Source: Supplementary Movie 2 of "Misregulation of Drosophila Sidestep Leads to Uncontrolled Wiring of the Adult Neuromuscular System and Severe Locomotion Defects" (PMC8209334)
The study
Sidestep (Side) is a membrane protein that attracts motor axons in Drosophila embryos. The authors ask whether it also has a role in wiring adult muscles during metamorphosis, by removing it or overexpressing it and examining muscle innervation and behaviour.

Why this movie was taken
To record wing and haltere movements in tethered adult flies. Each fly is glued by the scutum (dorsal thorax) to a fine pin. Rows, as labelled: top, ShGFP (control strain); middle, sideC137/sideI1563 (side mutant); bottom, Mef2>Side (Side overexpressed in developing muscles). Left column: whole fly, seen from the side; right column: apparently an enlargement of the thorax region of the same fly (not stated). Greyscale high-speed video with no fluorescence shown. Printed: 5000 fps, 1/10000 sec (probably exposure), 1280 x 1000; clock from +0.0 to +60.0 ms, so about 0.2 ms per recorded frame. Many file frames are repeats. No scale bar.

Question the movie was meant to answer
How do the wings and halteres move, individually and relative to each other, in tethered flies of each genotype?

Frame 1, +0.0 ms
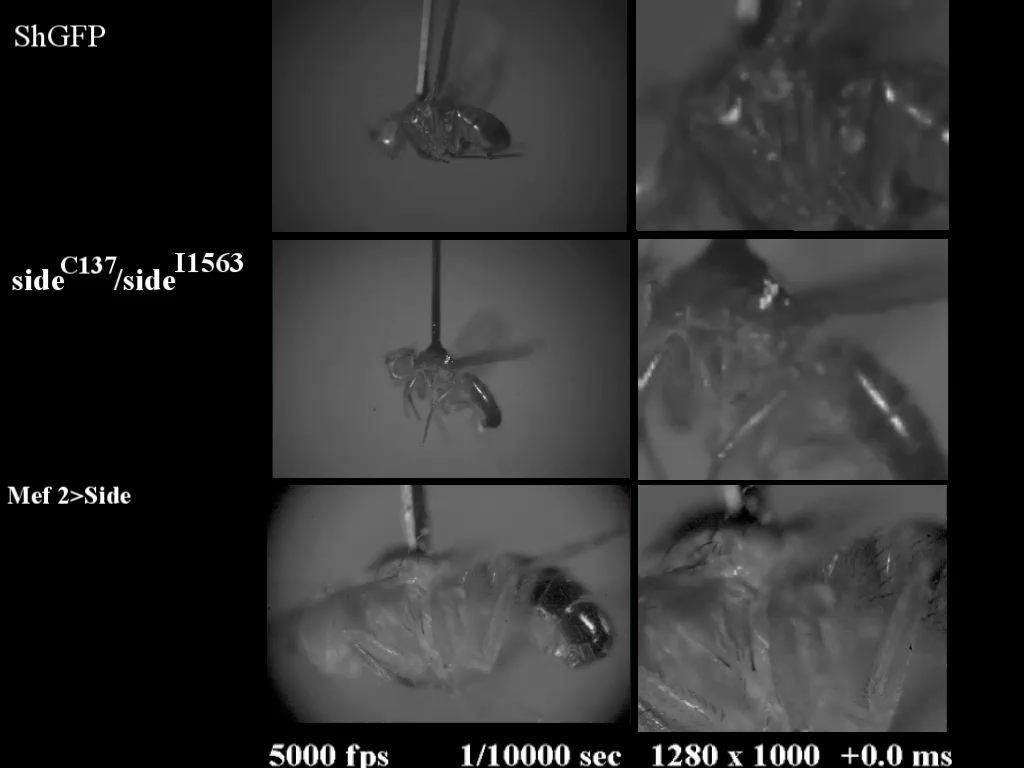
The system is the fly's flight motor, in which two opposing sets of indirect flight muscles deform the thoracic box and the hinge turns that small strain into wing strokes. In Drosophila these muscles are asynchronous: motor neuron spikes keep them calcium-activated, while stretch triggers each contraction, at roughly 200 strokes per second. Sixty milliseconds should therefore span about twelve strokes in a flying fly. Small direct muscles set stroke amplitude and wing posture. The halteres, modified hindwings, each have one asynchronous muscle that powers the upstroke, and a weak thoracic linkage locks them to the wings (PMC8629423), normally in antiphase; their strain sensors feed back onto steering motor neurons. Losing Side, or spreading it across all developing muscle, could misroute motor axons and weaken power, steering or this coupling.

At time zero the control holds its wings raised above the thorax, blurred, with its legs drawn against the body and a pale knob, probably the haltere, in front of the abdomen. The side mutant has one wing swept back nearly level and a fainter blade above it, probably the other wing, while its legs hang. In the Mef2>Side fly the near wing reaches forward across the head; a thin, jointed-looking profile behind the abdomen is probably a far leg. One frame cannot separate a stroke phase from a resting posture, so no defect can be assigned yet.

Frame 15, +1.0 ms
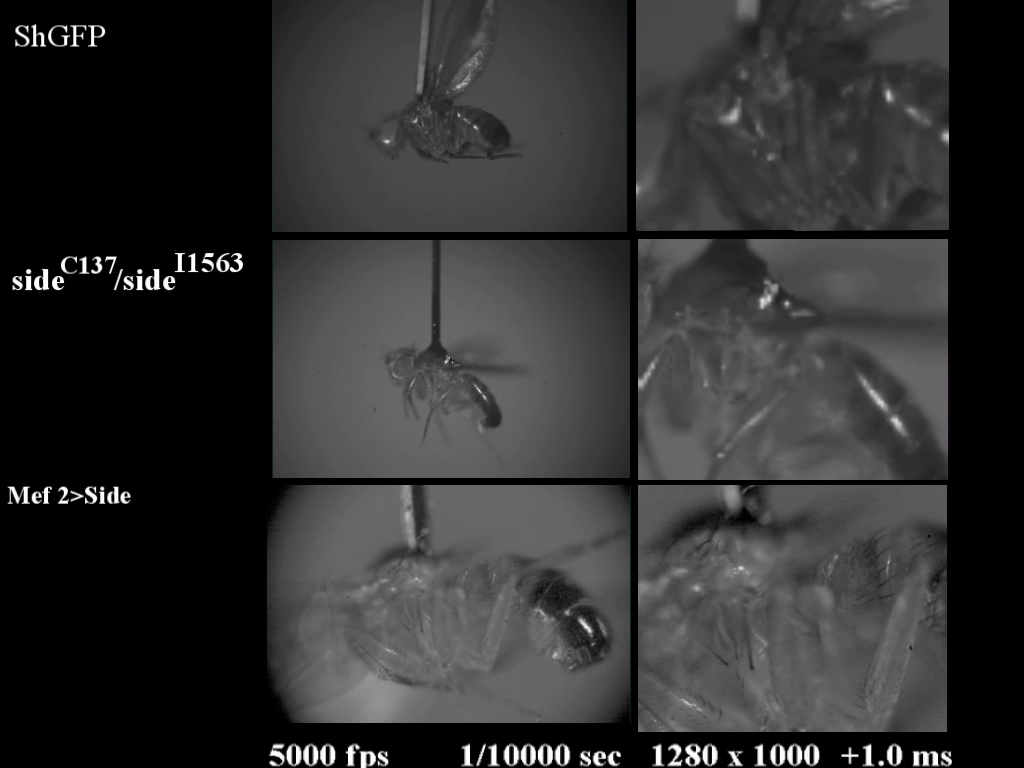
The control and Mef2>Side flies are both near a turning point of the stroke, but at opposite ends. The control's raised wings change from a blur to a crisp, shining blade that is still up at 1.0 ms. This fits dorsal reversal, when the wing slows and rotates at the hinge. Its haltere knob sinks in front of the abdomen and turns at its lowest point around 0.6 to 0.8 ms, faint against the thoracic side, so it is at the bottom of its swing while the wings are at the top, as antiphase predicts.

In Mef2>Side, the near wing, already forward over the head, drops past it and the legs and becomes a translucent blade, so its power muscles can drive a stroke. A pale knob, probably the haltere, stands out more clearly but hardly shifts.

In the side mutant, both wings sink together toward level, so they move in step. The travel looks small, but this view foreshortens the stroke, and one millisecond covers only part of a cycle.

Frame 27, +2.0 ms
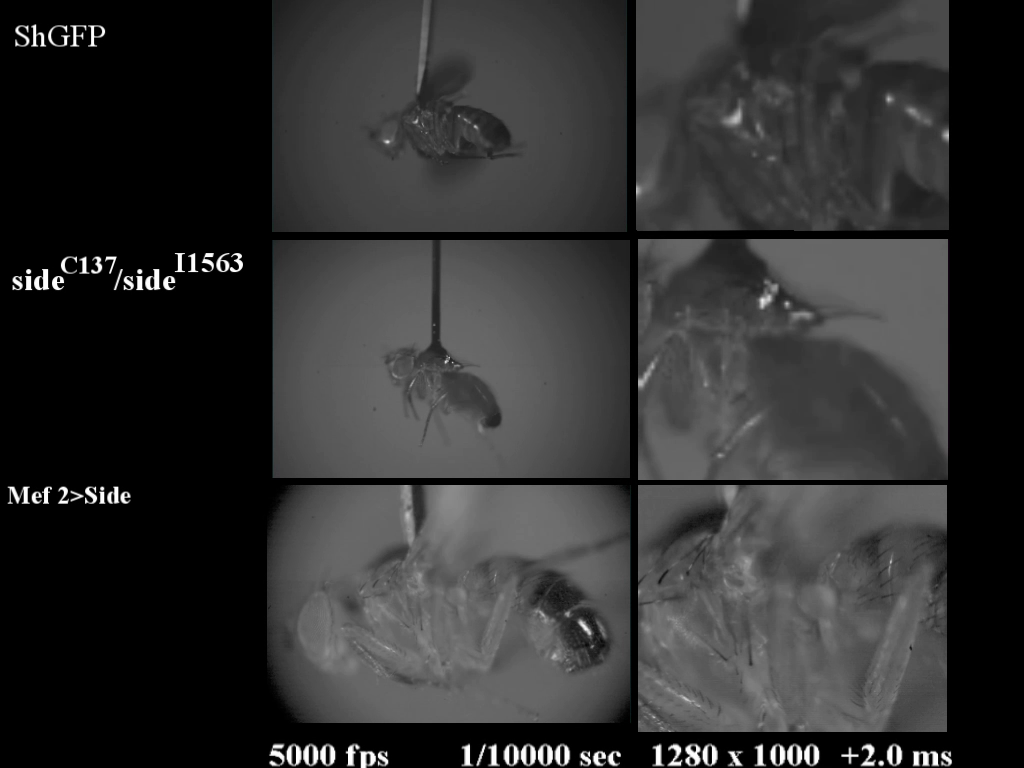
The control and side mutant are in downstroke while the Mef2>Side fly is in upstroke, so the power muscles and hinges of all three flies can drive a large wing excursion. In the control, the wings leave dorsal reversal slowly, then drop quickly, one blade foreshortened above the thorax and the other showing below the abdomen by 2.0 ms. Its haltere knob climbs about two and a half knob widths in the same millisecond, from the thoracic side to the level of the upper abdomen, so wing and haltere move in opposite directions.

In the side mutant, the near wing swings below level and spreads broadly over the abdomen, which argues against a gross loss of power. Before the wing covers it, a pale spot between scutellum and abdomen, probably the haltere, rises slightly against the falling wing, but by only a fraction of a knob width.

In Mef2>Side, the near wing clears the head, crosses the thorax and rises beside the pin, yet the presumed haltere stays almost fixed. That could mean weak haltere drive, perhaps from misrouted innervation, but motion toward the camera would be hidden, and a full cycle is needed.

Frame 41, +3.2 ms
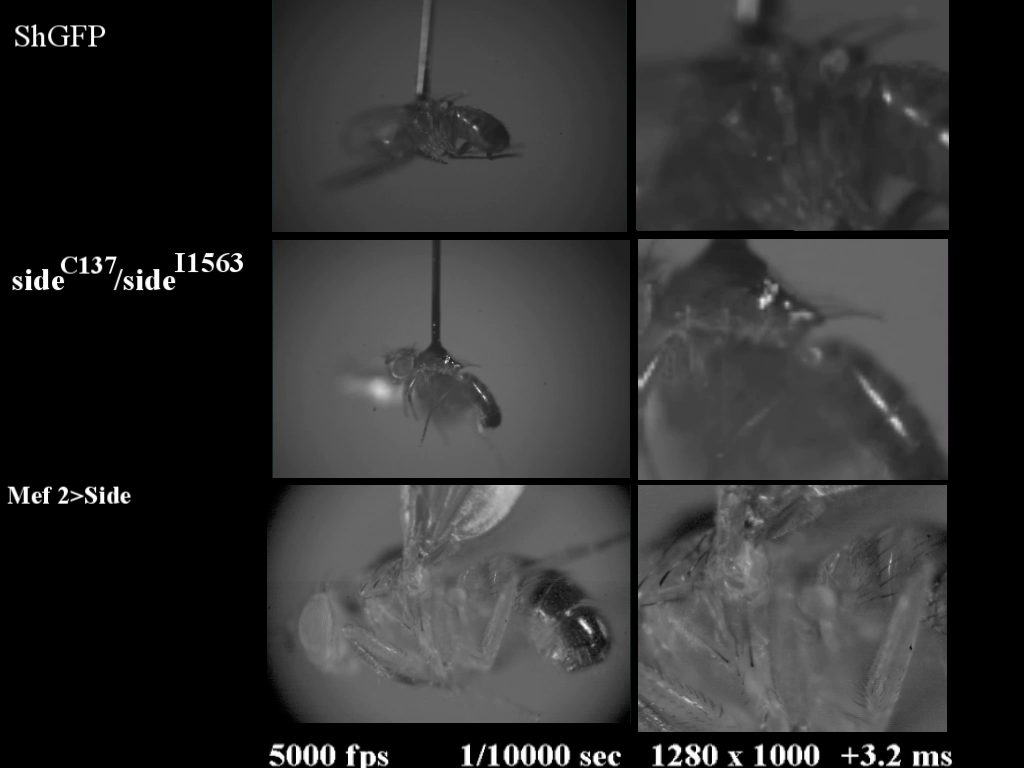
All three flies now reach or approach a stroke reversal, and the halteres begin to separate the genotypes. In the control, the wings sweep forward and down past the head, flash as their surfaces change angle, then slow into a better-defined blade, consistent with ventral reversal and supination at the hinge. Its haltere knob stands high beside the scutellum, completing an upswing of about four knob widths and strengthening the antiphase reading. In the side mutant, the wings also swing forward, exposing a knob between scutellum and abdomen that is only slightly higher than before; the haltere seems to move opposite to the wings without Side, but through a much shorter path in this view.

In Mef2>Side, the near wing rises quickly, then nearly stops above the thorax with its veins sharp: dorsal reversal. It has travelled from the bottom to the top of its stroke in about 2 ms, as expected near 200 strokes per second. The presumed haltere stays almost fixed at mid-height throughout. That makes weak haltere drive more plausible than lost wing power, perhaps through misrouted haltere innervation, though a full cycle is still needed.

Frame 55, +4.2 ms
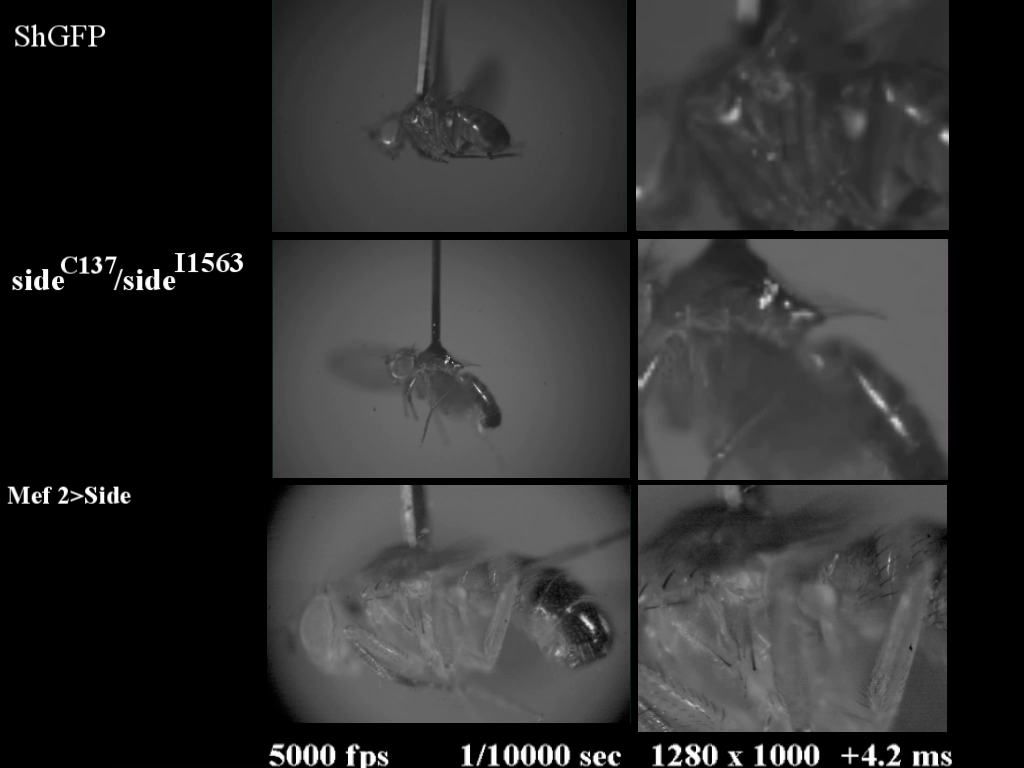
In the control, the dorsoventral muscles are presumably driving the upstroke: the wings leave ventral reversal, sweep back across the thorax and are rising behind the pin by 4.2 ms. Its haltere meanwhile drops from beside the scutellum to in front of the abdomen. These opposite movements are the clearest evidence yet for antiphase coupling.

The side mutant lingers around ventral reversal. The wing surface ahead of the head loses its flash and broadens into a translucent blade, consistent with rotation at the hinge before upstroke. Its knob is already sinking, by about a quarter of its width, although the wings have not yet started back, so this haltere appears to turn earlier than its wings.

In Mef2>Side, the near wing leaves dorsal reversal and accelerates into downstroke, blurring across the upper thorax by 4.2 ms. A dark blade shows below the abdomen at that moment, as in the control at 2.0 ms, so the far wing is probably falling with it. The presumed haltere still holds mid-height, although the control's swung clearly within this same millisecond. Wing power without matching haltere motion favours a haltere-specific defect; faulty innervation, muscle or mechanical linkage could each explain it.

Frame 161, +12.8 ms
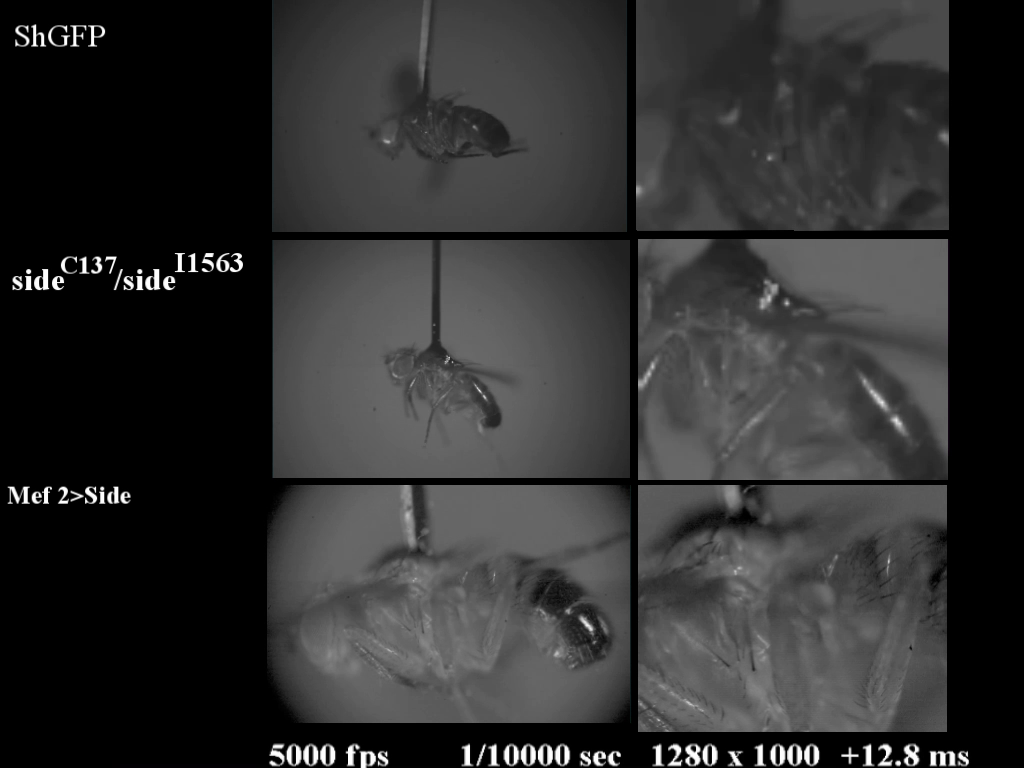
A full wingbeat is now covered in all three flies, and the Mef2>Side fly's presumed haltere stays at mid-height through downstroke, ventral reversal, upstroke and dorsal reversal. The knob keeps its outline as well as its place, making hidden motion toward the camera unlikely. The wing meanwhile repeats its stroke in about 4.3 ms, near 232 per second, so the asynchronous power muscles are active and the fault seems confined to haltere drive. Misrouted axons, weak haltere muscle or failed linkage remain possible.

The control repeats in about 4.4 ms, near 225 strokes per second. Its haltere swings about four knob widths each cycle, high beside the scutellum at ventral reversal and low on the thoracic side at dorsal reversal, so antiphase now holds over whole strokes.

The side mutant's stroke takes about 7.1 ms, near 141 per second. Its knob keeps the wings' rhythm but moves less than one knob width, and it turns about 1 ms before the wings at each end, so it runs roughly opposite to them rather than in exact antiphase. Weak haltere drive could give both features, though this angled view may distort them and this is one fly.

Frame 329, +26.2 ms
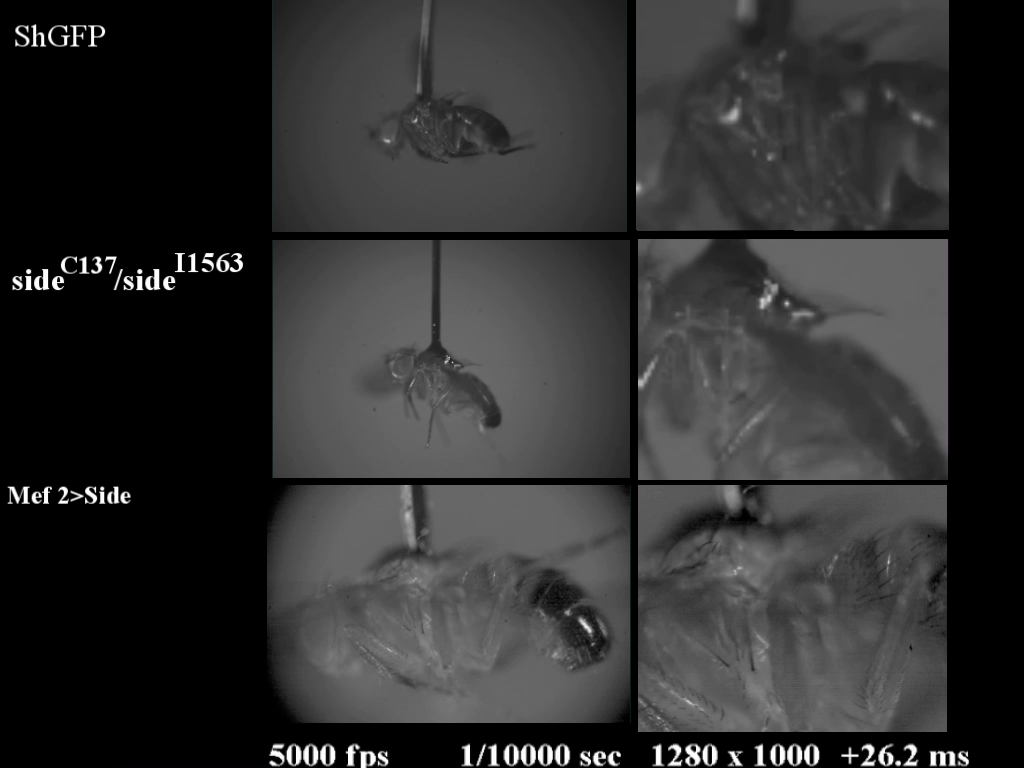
All three flies sustain flight-like beating, and the main contrast persists: wing power continues in Mef2>Side while its presumed haltere does not beat visibly. Its knob stays at mid-height beside the abdomen while the wing passes through ventral reversal, upstroke, dorsal reversal and downstroke, so the missing swing is not a brief pause. Because stretch-activated wing muscles keep oscillating, the defect probably lies in haltere muscle, its innervation or the thoracic linkage; the movie cannot choose between them.

The Mef2>Side wing keeps its cycle of about 4.3 ms, close to the control. The side mutant goes from raised wings through ventral reversal only to mid-upstroke in that time. This supports a slower beat, perhaps from weaker muscle activation or different thoracic mechanics. Its knob reappears high while the wings are forward, so haltere and wing stay at the same slow frequency, although the knob's path remains far shorter than the control's.

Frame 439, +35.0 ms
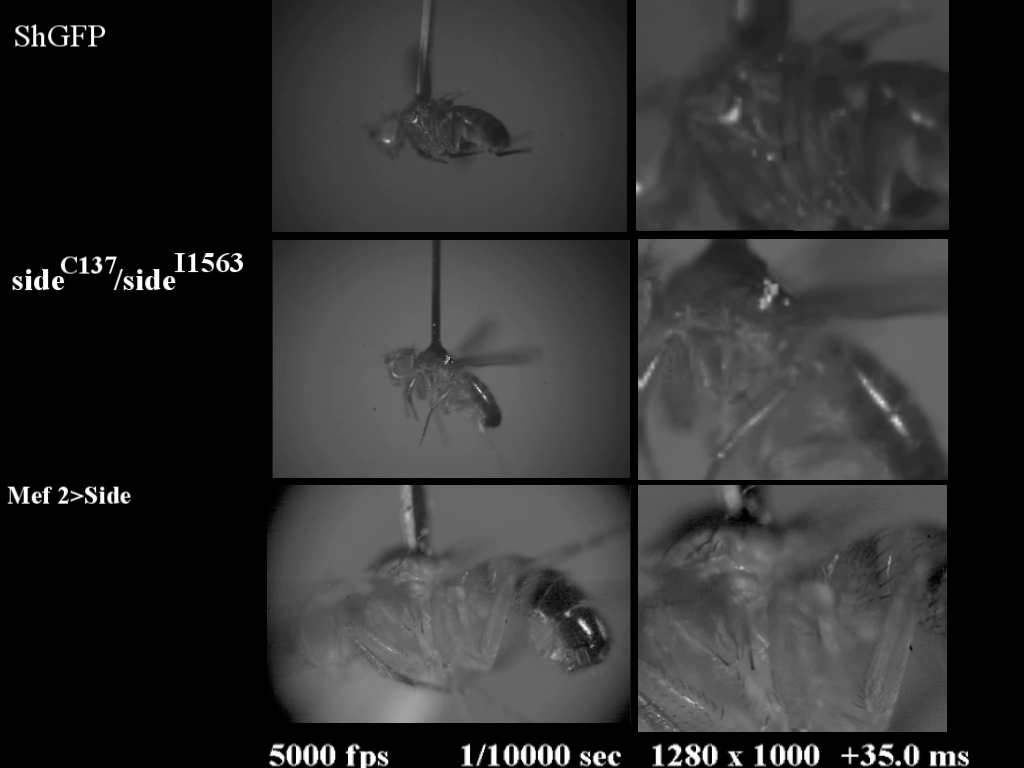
All three flies keep their flight motors oscillating, and each genotype repeats its earlier pattern, so the differences are sustained rather than momentary. The control returns to nearly the same upstroke posture after 4.4 ms and again after 8.8 ms, about 226 strokes per second, and a pale knob, probably its haltere, appears high by the scutellum as the wings reach ventral reversal.

The side mutant takes about 2.8 ms to go from wings forward to swept back and still rising, so its full cycle must exceed 5 ms. Its early-upstroke posture recurs after about 7 ms, which strengthens the slower-beat reading. Its knob is high while the wings are forward and slightly lower during upstroke, again moving roughly against the wings but through less than one knob width.

In Mef2>Side, the wing passes from ventral to dorsal reversal and back in roughly 4.0 to 4.4 ms, so its rate is at least close to control. The presumed haltere keeps its place throughout, probably because its muscle, innervation or linkage fails.

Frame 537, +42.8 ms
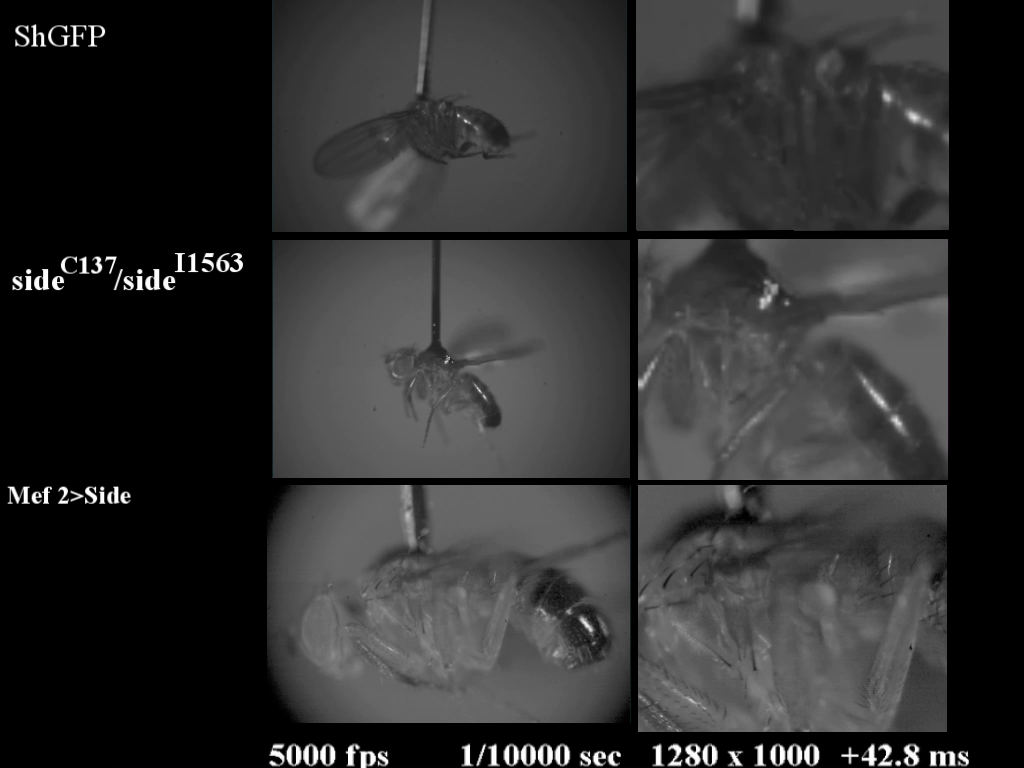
All three flight motors remain active, with the genotype contrast unchanged. The control still completes a stroke in about 4.4 ms, its wings returning to ventral reversal and its knob, probably the haltere, again standing high beside the scutellum, as antiphase predicts.

The side mutant uses that same interval to go only from wings forward to wings swept back and still rising. It lingers more than 1 ms around ventral reversal, and a similar upstroke posture recurs after about 7 ms, supporting a slower beat. Its knob peaks as the wings come forward and is already sinking while they still linger there, so it turns ahead of the wings. Haltere and wing are therefore still locked in frequency, but not in the control's close antiphase.

In Mef2>Side, the wing passes through both reversals at about 232 strokes per second, slightly faster than the control. The presumed haltere holds mid-height throughout, so its failure again accompanies near-normal wing oscillation.

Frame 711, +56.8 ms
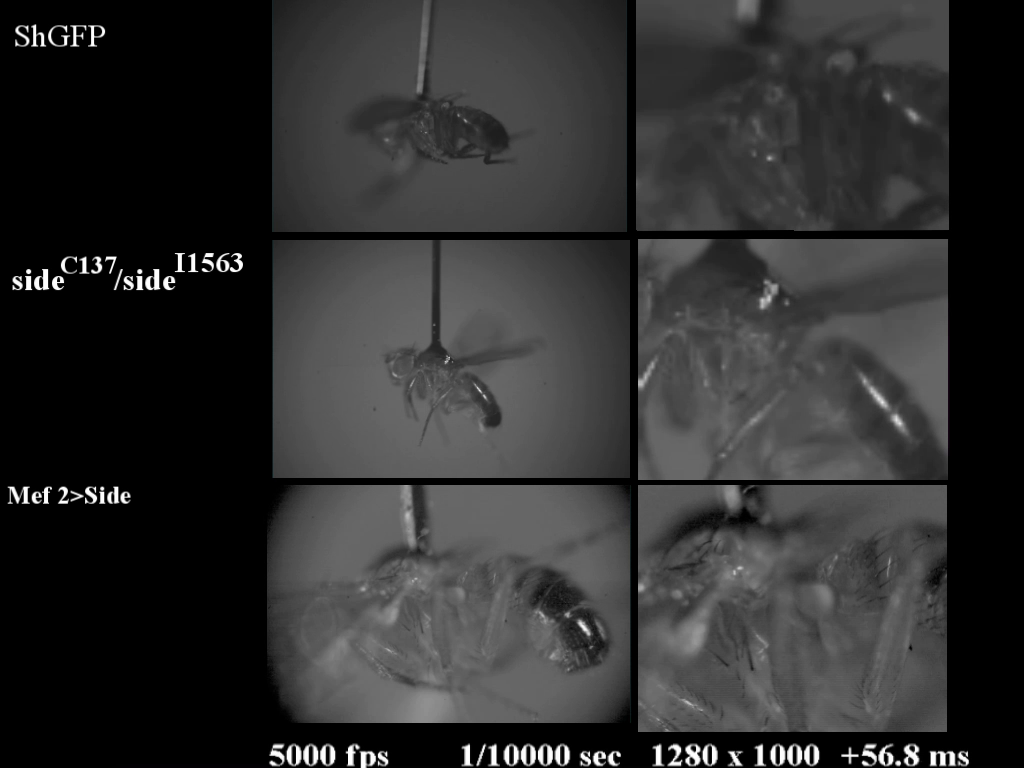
The three motors hold the same states near the end of the recording, and the side mutant's haltere shows the same short, early swing in every cycle. Its knob, probably the haltere, stands high between scutellum and abdomen while the wings are forward around ventral reversal. It sinks and is covered as they start back, and a pale spot then appears less than one knob width lower as they rise. The control's knob covers about four widths, so what persists without Side in this fly is the shared rhythm, not a full haltere stroke. The mutant's wings recover nearly the same upstroke posture after 14 ms, best read as two strokes of about 7 ms, since 4.4 ms again covers only part of a cycle.

The control still completes a stroke in about 4.4 ms, its knob again high near ventral reversal. The Mef2>Side wing keeps a near-control rate through both reversals, yet its presumed haltere holds mid-height. A sustained haltere-drive defect remains the best explanation for this fly. Misrouted motor axons are plausible given Side's attractant role, but muscle or linkage defects remain possible.

